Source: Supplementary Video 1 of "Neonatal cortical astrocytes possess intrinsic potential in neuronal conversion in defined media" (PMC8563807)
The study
The authors culture astrocytes from the cortex of newborn mice, change the culture medium, and test what the cells become, using lineage tracing, marker staining, electrophysiology and transplantation.

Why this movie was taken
It is live imaging of cultured astrocytes, related to Fig. S2, after the switch from astrocyte medium to neuronal induction medium (DMEM/F12 with B27, N2, BDNF and GDNF). The paper compares this medium with and without an added chemical cocktail (VCR); the legend does not say which is shown, but the text suggests no cocktail. Red is most likely tdTomato, from GFAP-Cre:R26RtdTomato mice, which marks astrocytes and cells derived from them; the legend does not name it. Single panel, Olympus IX81-ZDC2 microscope. Imaging is said to cover 8 days; the interval is not given. A small time stamp is printed at bottom left, but its units are unclear. Scale bar 0.1 mm. The white arrow was added by the authors; its target is not explained.

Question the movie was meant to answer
What happens, if anything, to the shape and behaviour of individual labelled cells over time in this medium?

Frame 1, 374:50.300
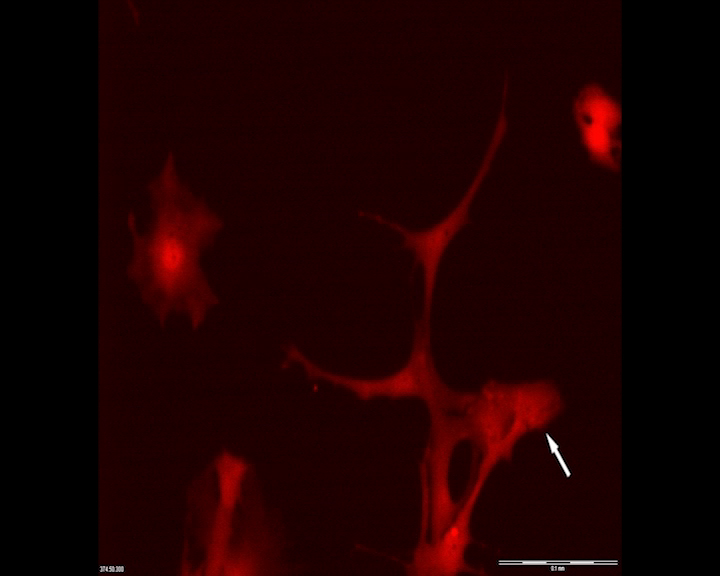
These are cortical astrocytes from newborn mice, now in a medium meant to support neurons. The signal is most likely tdTomato, switched on permanently when GFAP-Cre removes its stop cassette. It fills the cytoplasm and passes to daughters, so it reports GFAP-Cre history (which can include progenitors), not current identity. In culture, astrocytes typically spread flat, held by actin stress fibres and focal adhesions. RhoA activity opposes stellation in cultured astrocytes (PMC9856770), so losing serum signals that drive RhoA probably lets them form processes. The experiment asks whether cells in B27, N2, BDNF and GDNF go beyond such remodelling toward neuron-like form.

The population is already mixed. One isolated cell keeps the astrocyte-like state, spread about 80 by 105 µm with a thick, bright centre and thin, spiky margins. Others are drawn into tapering, branched processes and touch in a network where cell borders cannot be resolved. The arrowed cell, or part of one, is still a broad sheet joined to that network. A compact, bright cell with dark, vacuole-like gaps may be rounding or stressed. The long processes could be stellation, migration or early conversion; shape alone cannot decide. The clock's units are unclear, so the time since the medium switch is unknown.

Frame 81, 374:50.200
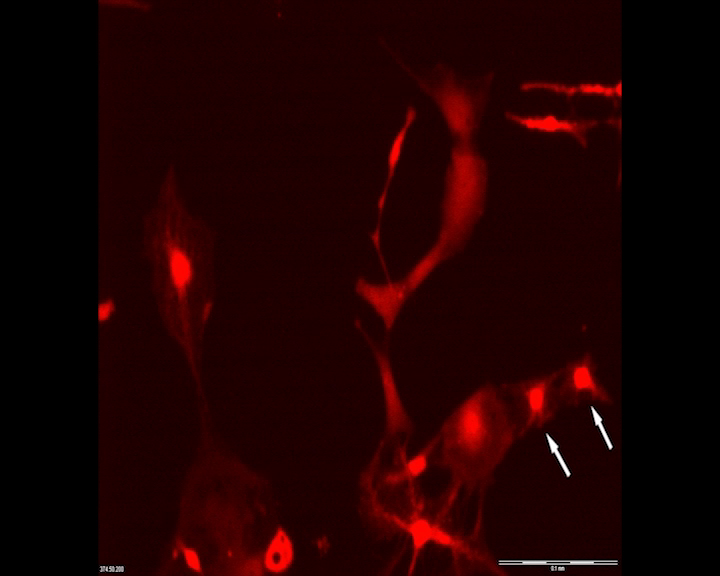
Several labelled cells are leaving the flat astrocyte-like state and pulling cytoplasm into compact bodies with thin processes, while others spread. The arrowed sheet first resolved into two bright centres. One stayed in a broad, spread cell, and the other, at the sheet's leading end, was later replaced by two small arrowed bodies, each about 15-20 µm, still joined by thin strands. Division fits this best, but a hidden neighbour could have separated. Images six hours or more apart would usually miss mitosis. The nearest thing to it is a smooth, bright body about 15 by 19 µm on a spread cell in the network. Six hours later, if the stamp counts minutes, it was gone and a thin spindle cell lay nearby.

The isolated astrocyte sent a long process toward its neighbour, then thinned it while its centre condensed above a faint, fibrous margin. That neighbour first narrowed into strands and then spread into a thin sheet, so retraction is already reversible. Changing contractile adhesion, with microtubule-supported processes, probably drives both. The higher signal may reflect thicker cell bodies rather than more tdTomato. The network has separated into spindle and multipolar cells. The gapped cell opened into branches, apparently giving elongated cells, which weakens my stress reading. These forms are neuron-like, but stellate astrocytes or progenitors could match them.

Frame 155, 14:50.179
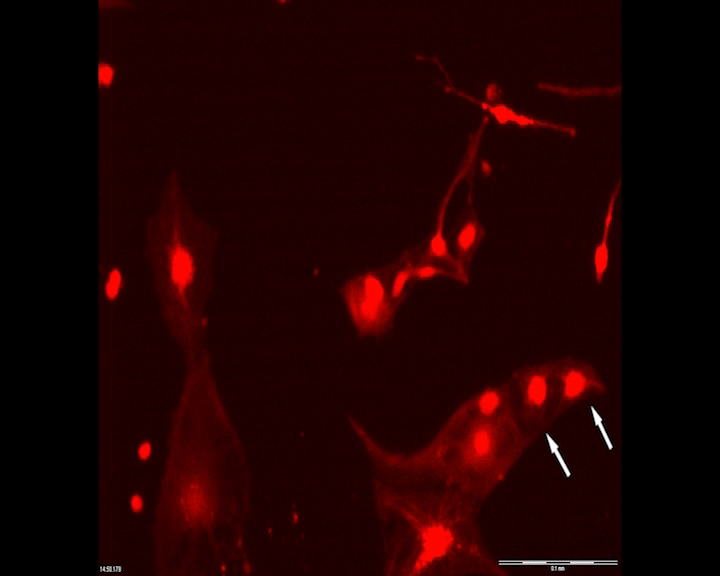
The culture is making more small, compact cells while some neighbours stay, or become again, broad and flat. In the central chain, a broad, dim cell was replaced by two bright bodies pressed together, which then moved apart and ended as an oval and a teardrop-shaped cell with a long process. That sequence fits rounding, division and re-spreading, though no mitotic figure was caught. Migration probably adds cells too: a mobile spindle cell seen approaching the large spread cell is gone, and a second bright body now lies there. Two more compact cells lie beside the flat astrocyte below the isolated cell.

The arrowed pair persists, more likely sisters than debris, but faint cytoplasm has spread around both. The lower branched network is filling into a sheet and the isolated astrocyte is still flat, so adhesion and spreading go on beside the making of compact cells. A bipolar cell now has a fine, branched process lying where a spindle cell has just left, so it may be exploring that path; a progenitor could do likewise. The stamp's minutes:seconds form and steps of 360 suggest an image every six hours. This interval therefore holds 12 hours plus an unknown gap where the stamp restarts.

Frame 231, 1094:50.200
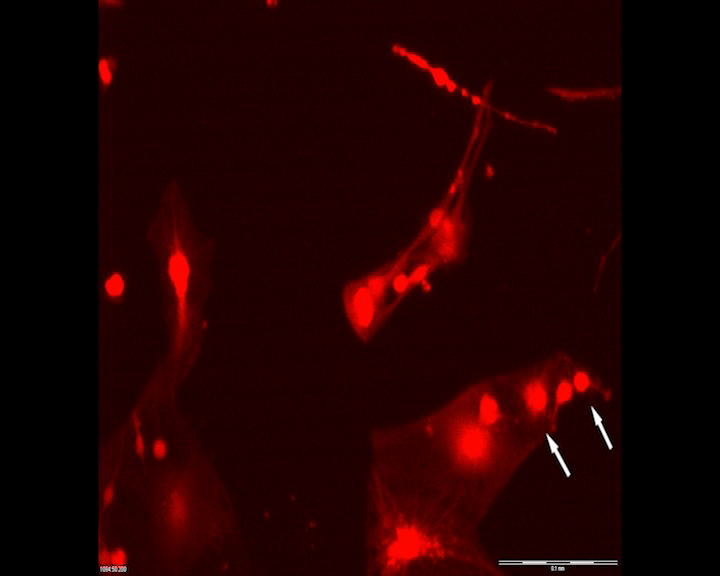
The labelled cells are migrating, and single bodies are still being replaced by pairs. If the stamp counts minutes, this interval covers about 18 hours. The outer arrowed cell stayed single, then in roughly the last six hours was replaced by two smaller, touching bodies with thin processes, while its probable sister stayed beside them. Again no mitotic figure was caught, as expected with six-hour steps, but a second round of division fits best. Repeated division would suggest proliferating progenitor-like cells or astrocytes, because neurons do not divide.

The bipolar cell moved its body about 55 µm, past the crossing point and into its leading process, leaving a thin, beaded trailing process. The spindle cell at the culture's far margin likewise slid out of view, leaving a faint process behind. Both resemble somal translocation, probably microtubule- and actomyosin-driven, though beading could also mean stress. The bipolar cell's fine, branched process was thus the path its body followed, which suits exploration before a move better than neurite growth. Small cells now lie on the flat astrocyte below the isolated cell, some with thin processes. The broad lower sheet remains spread, so responses still differ between neighbours.

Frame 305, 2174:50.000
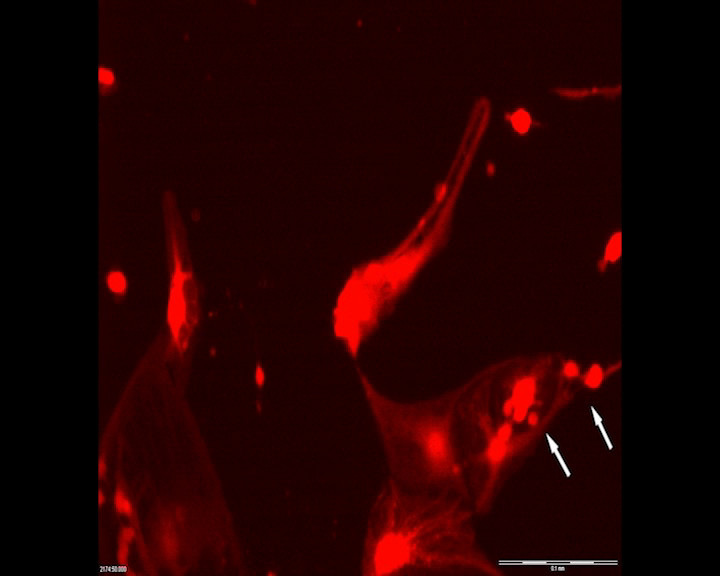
The culture keeps its split: compact cells remodel within hours while spread cells beneath them stay astrocyte-like. The bipolar cell pulled in its beaded process within about six hours, and a body with two short processes, probably the same cell, appeared where its thin process had run. It then drew both in until it was nearly round. That could be a reversal of migration, but rounding with lost processes also fits preparation for division or early degeneration.

In the lower sheet, one bright centre gave way to two, now split by a border, so a flat astrocyte may have divided, or overlapping neighbours separated. Above it, a compact cell gave way to pieces of roughly 5-10 µm. The inner arrowed body beside it then became a lobed mass about 30 µm long, ringed by a dim zone of the flat cell. Apoptotic fragments are possible, but the mass enlarged instead of being cleared, so small daughters or cells gathering there are at least as likely. The outer arrowed bodies drew apart, then one enlarged and two reappeared; migration or another division could explain this.

Small cells also collect on the left-hand flat astrocyte. The central chain condensed and now joins the sheet's pointed corner, whose concave edge suggests actomyosin tension. None of this yet establishes neuronal identity.

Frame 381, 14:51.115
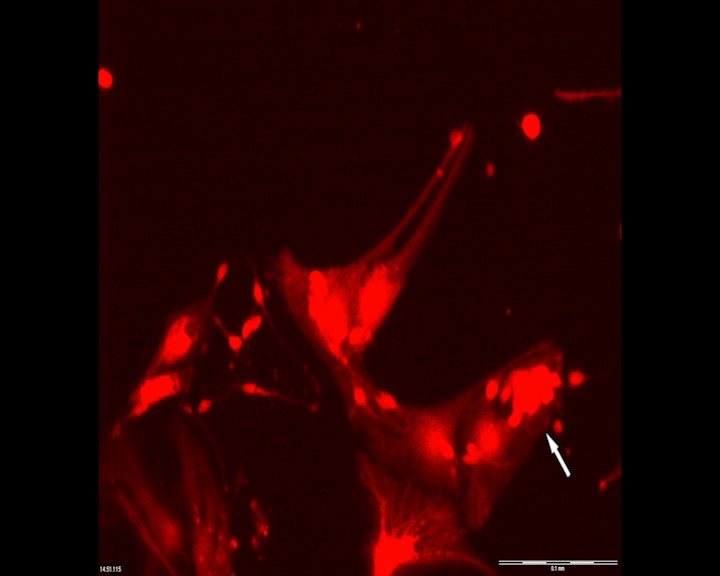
The culture is now producing many small, process-bearing cells around astrocytes that stay spread. The ground between the left-hand cell and the central chain, nearly empty before the stamp reset, now holds about six bodies, roughly 10-15 µm long, several with thin processes, one trailing a strand of about 100 µm. Small cells already dotted the neighbouring flat astrocyte, and one or two lay below the central mass, so both probably supplied migrants, with division adding more. They resemble neuroblasts on an astrocyte bed, but oligodendrocyte progenitors also look like this, and neonatal cultures can contain progenitors. The flat astrocyte that carried small cells has drawn into separate ribbons, perhaps as its adhesion failed.

Most arrowed bodies gathered at the sheet's tip and formed a tight cluster about 50 µm long; bright area on the sheet rose by about half across the reset. Adhesion and proliferation could both build it; I cannot count cells within it. The left-hand cell shortened its process over about twelve hours, and two bright cells now lie there, perhaps sisters. The central mass likewise shows two main bright bodies.

The former bipolar cell is a smooth ball about 15 µm wide that has lost its processes and barely moved, which suggests arrest or death more than migration. The stamp passed 48 hours before resetting; the gap's length is unknown.

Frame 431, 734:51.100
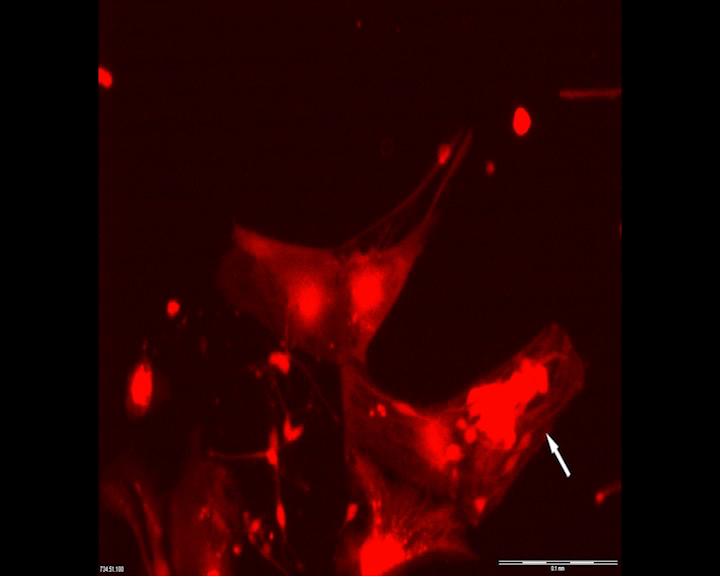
The small cells are migrating across the culture and gathering on the astrocytes. In roughly the first six hours, if the stamp counts minutes, about ten occupied the gap below the central pair and many more covered the lower sheet, where bright area rose by about half. By the end fewer remained in the gap, and the arrowed cluster had lengthened from about 50 to 70 µm. Over the second six hours the sheet's total bright area hardly changed while its other centre lost small cells, so this later growth was mostly recruitment. Cell-cell adhesion, perhaps through cadherins or NCAM, probably holds the cluster. One small cell now holds out a thin process of about 50 µm, fitting a neuroblast or glial progenitor exploring its surroundings.

The central pair flattened early, its left cell spreading about 50 µm outward. Small bodies on top also disappeared, so I was wrong to read all that brightness as condensed astrocytes; some of those bodies probably moved into the gap. A thin, fibrous margin beyond the cluster suggests its astrocyte bed is spreading too. The left-hand pair fared differently: the upper cell was replaced by a compact body beside fragments and the lower one shrank, suggesting detachment or death, though migration could explain part of this.

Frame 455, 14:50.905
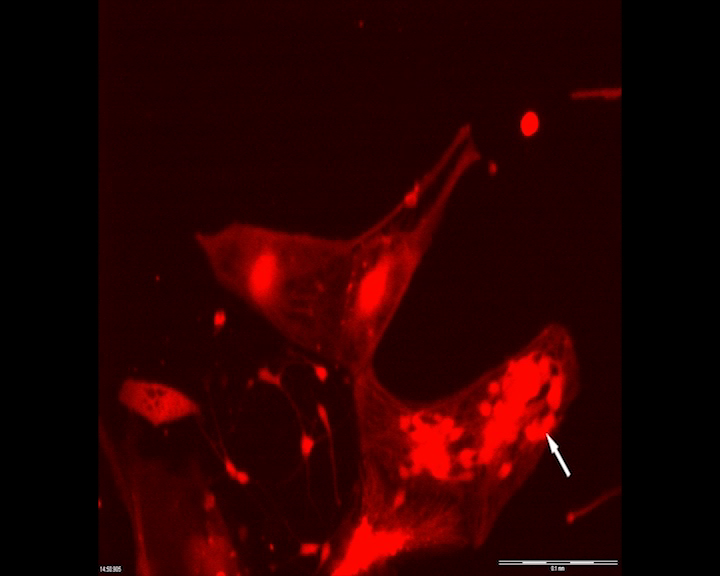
The small cells are holding out long, thin processes in the gap, while those on the astrocytes form larger aggregates. In the gap, bodies of roughly 10-15 µm carry processes of about 40-60 µm that run toward or across one another. Microtubule-supported outgrowth, perhaps favoured by BDNF signalling through TrkB, could produce this. Immature neurons or neuroblasts would look like this, but so would migrating glial progenitors, and contacts do not show synapses.

The arrowed cluster lengthened only from about 70 to 80 µm but now resolves partly into rounded bodies, so it is many cells. The larger change is a second cluster over the sheet's other centre, about 50 µm long. Total bright area on the sheet rose by over a third across the stamp reset, whose length is unknown, so immigration or division must have added cells; adhesion alone would not. A small body on the central astrocyte's process now lies about 40 µm closer to its base, perhaps having crawled along it.

The central astrocytes' centres moved from about 55 to 100 µm apart as the left one shifted outward. The compact left-hand cell appears to have spread, with vacuole-like gaps, which weakens my death reading.

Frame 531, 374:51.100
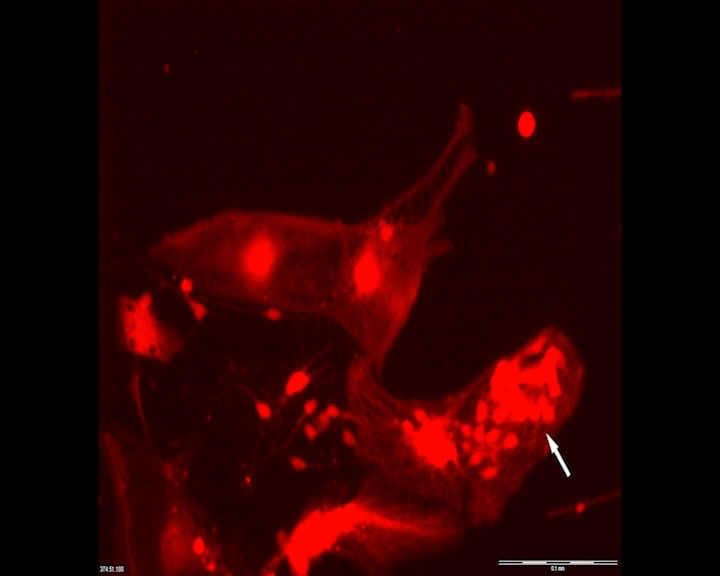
The small cells are migrating on reversible processes. Those in the gap lost the crossing processes I described and gathered in a loose chain along the central astrocytes' border, one teardrop-shaped cell still trailing a process of about 65 µm, then spread out again. I therefore correct my outgrowth reading: many of those strands were probably leading or trailing processes of migrating cells. By the end, one cell with a larger body, about 20 µm, bears several fine processes toward the astrocytes, resembling an early multipolar neuron, though a glial progenitor could look similar.

The arrowed cluster first shifted toward its neighbour, then partly broke up: a compact group remains at the sheet's tip, with about ten separate oval cells between the two clusters. Bright area on the sheet held within about 7%, so the cells mostly rearranged and net addition had slowed. Their adhesion is evidently loose enough for this. The body on the astrocyte's process moved a further 30 µm or so onto the cell, supporting crawling.

The vacuolated cell moved about 45 µm and reshaped, further weakening my death reading. The left central astrocyte's outer edge advanced by about 35-40 µm while the pair's centres kept their spacing, so flat cells persist.

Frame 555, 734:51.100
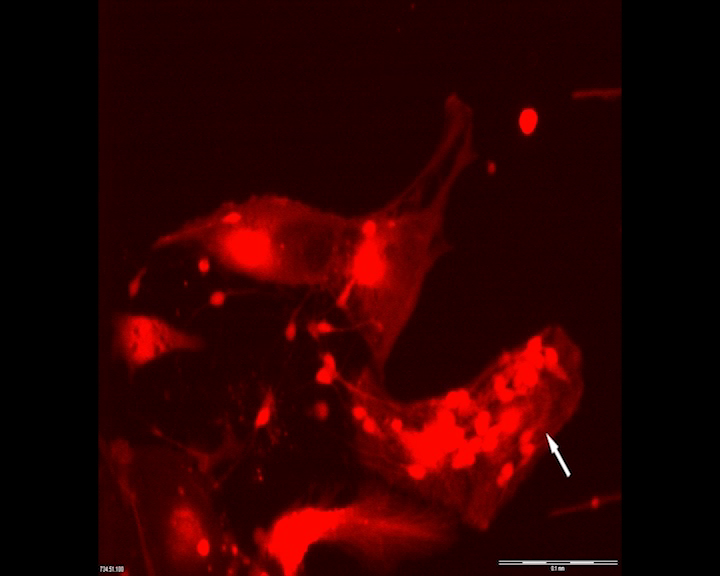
The small cells are redistributing across their astrocyte bed. If the stamp counts minutes, over about six hours the compact arrowed group shrank from about 70 to 40-55 µm as cells loosened from it, while the neighbouring cluster, about 50 µm long before, now forms an almost continuous mass of about 100 µm toward it. Bright area on the sheet rose only about 10%, so migration between weakly adhesive groups probably explains most of this; division may add a little, but I cannot count cells within the mass.

Cells in the gap have shifted toward the central astrocytes, several with leading-type processes reaching onto them, one about 45 µm long. Oligodendrocyte progenitors spread and move on astrocytes (PMC3868919), whereas neuroblasts migrate well on olfactory-stream astrocytes but not on cortical ones (PMC4820452), so this movement does not favour neuroblasts. I can no longer identify the multi-process cell, so its neuron-like form may have been brief.

The left central astrocyte drew its lower border in by about 15-20 µm and tapered at its outer end, while its upper border moved out by about 10 µm. The neck joining its partner to the sheet thinned. Loss of adhesion or renewed contraction could cause both. The vacuolated cell survives, extending a short process.

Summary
The cultured cells act as two linked populations: flat astrocytes forming an adhesive bed, and small cells that appear to multiply, then migrate over it. At first clock 374:50.300, labelled cells are spread or drawn into thick branches. By 14:50.179, some have condensed into compact bodies, and the arrowed sheet carries two likely daughters. Over the next 18 hours or so, if the stamp counts minutes, one of these is replaced by a pair. By 14:51.115, after a reset beyond 48 hours, many 10-15 µm cells with thin processes surround the astrocytes, and a cluster occupies the arrowed site. Bright area on the lower sheet roughly triples between 2174:50.000 and 14:50.905, then stays within about 10% as the arrowed cluster loosens and its neighbour grows, so late change is mainly rearrangement.

Division probably supplies cells, reversible processes carry them, and weak adhesion lets them gather and disperse. Actomyosin and focal adhesions presumably hold the astrocytes flat. The movie is only 24 images, six hours apart where the stamp runs on. These runs add up to about 102 hours; six resets hide the rest of the reported 8 days.

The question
Partly answered. Individual labelled cells do change: some flat cells condense, likely divide and give rise locally to small, mobile, process-bearing cells, while others remain or become spread again. Frames 374:50.300 and 14:50.179 show the early change at the arrow; 14:51.115 and 14:50.905 show the small cells and cluster; 734:51.100 shows their redistribution beside persistent astrocytes. One bipolar cell, after migrating, rounded into a 15 µm ball and then stayed nearly still to the end, so not every process-bearing cell progressed.

The small cells resemble neuroblasts or glial progenitors, and their processes proved transient, so neuronal identity is not shown. No mitotic figure was identified, as six-hour steps would predict, and immigration prevents assigning the whole cluster to one founder. Without a control medium, the movie cannot show that the induction medium caused this.

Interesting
1. One or a few arrowed cells may seed a local burst resembling transit amplification, in which progenitors divide repeatedly before differentiating. The rise and plateau of bright area on the sheet would fit, but so would a wave of immigration. Confidence is moderate for proliferation, low for clonality. Test with multicolour lineage tracing, imaging every few minutes, EdU, and Ascl1, DCX and OLIG2 staining.

2. The small cells cluster on spread astrocytes, while open ground in the sheet's concave side stays almost empty. Astrocytes may provide adhesion or local cues; N-cadherin helps oligodendrocyte progenitors adhere to perinatal astrocytes (PMC3868919). Confidence is moderate; small cells also cross the gap, where unlabelled cells could support them. Test by patterning or ablating astrocytes, blocking N-cadherin or NCAM, and labelling all cells.

3. The left-hand cell holds many vacuole-like gaps at 14:50.905, yet by 734:51.100 what is probably the same cell has moved, reshaped and extended a process. It may tolerate a stress such as swollen endosomes or lipid storage, rather than die. Confidence is low, because the gaps' contents are unknown. Test with LAMP1, lipid and live caspase reporters during imaging.

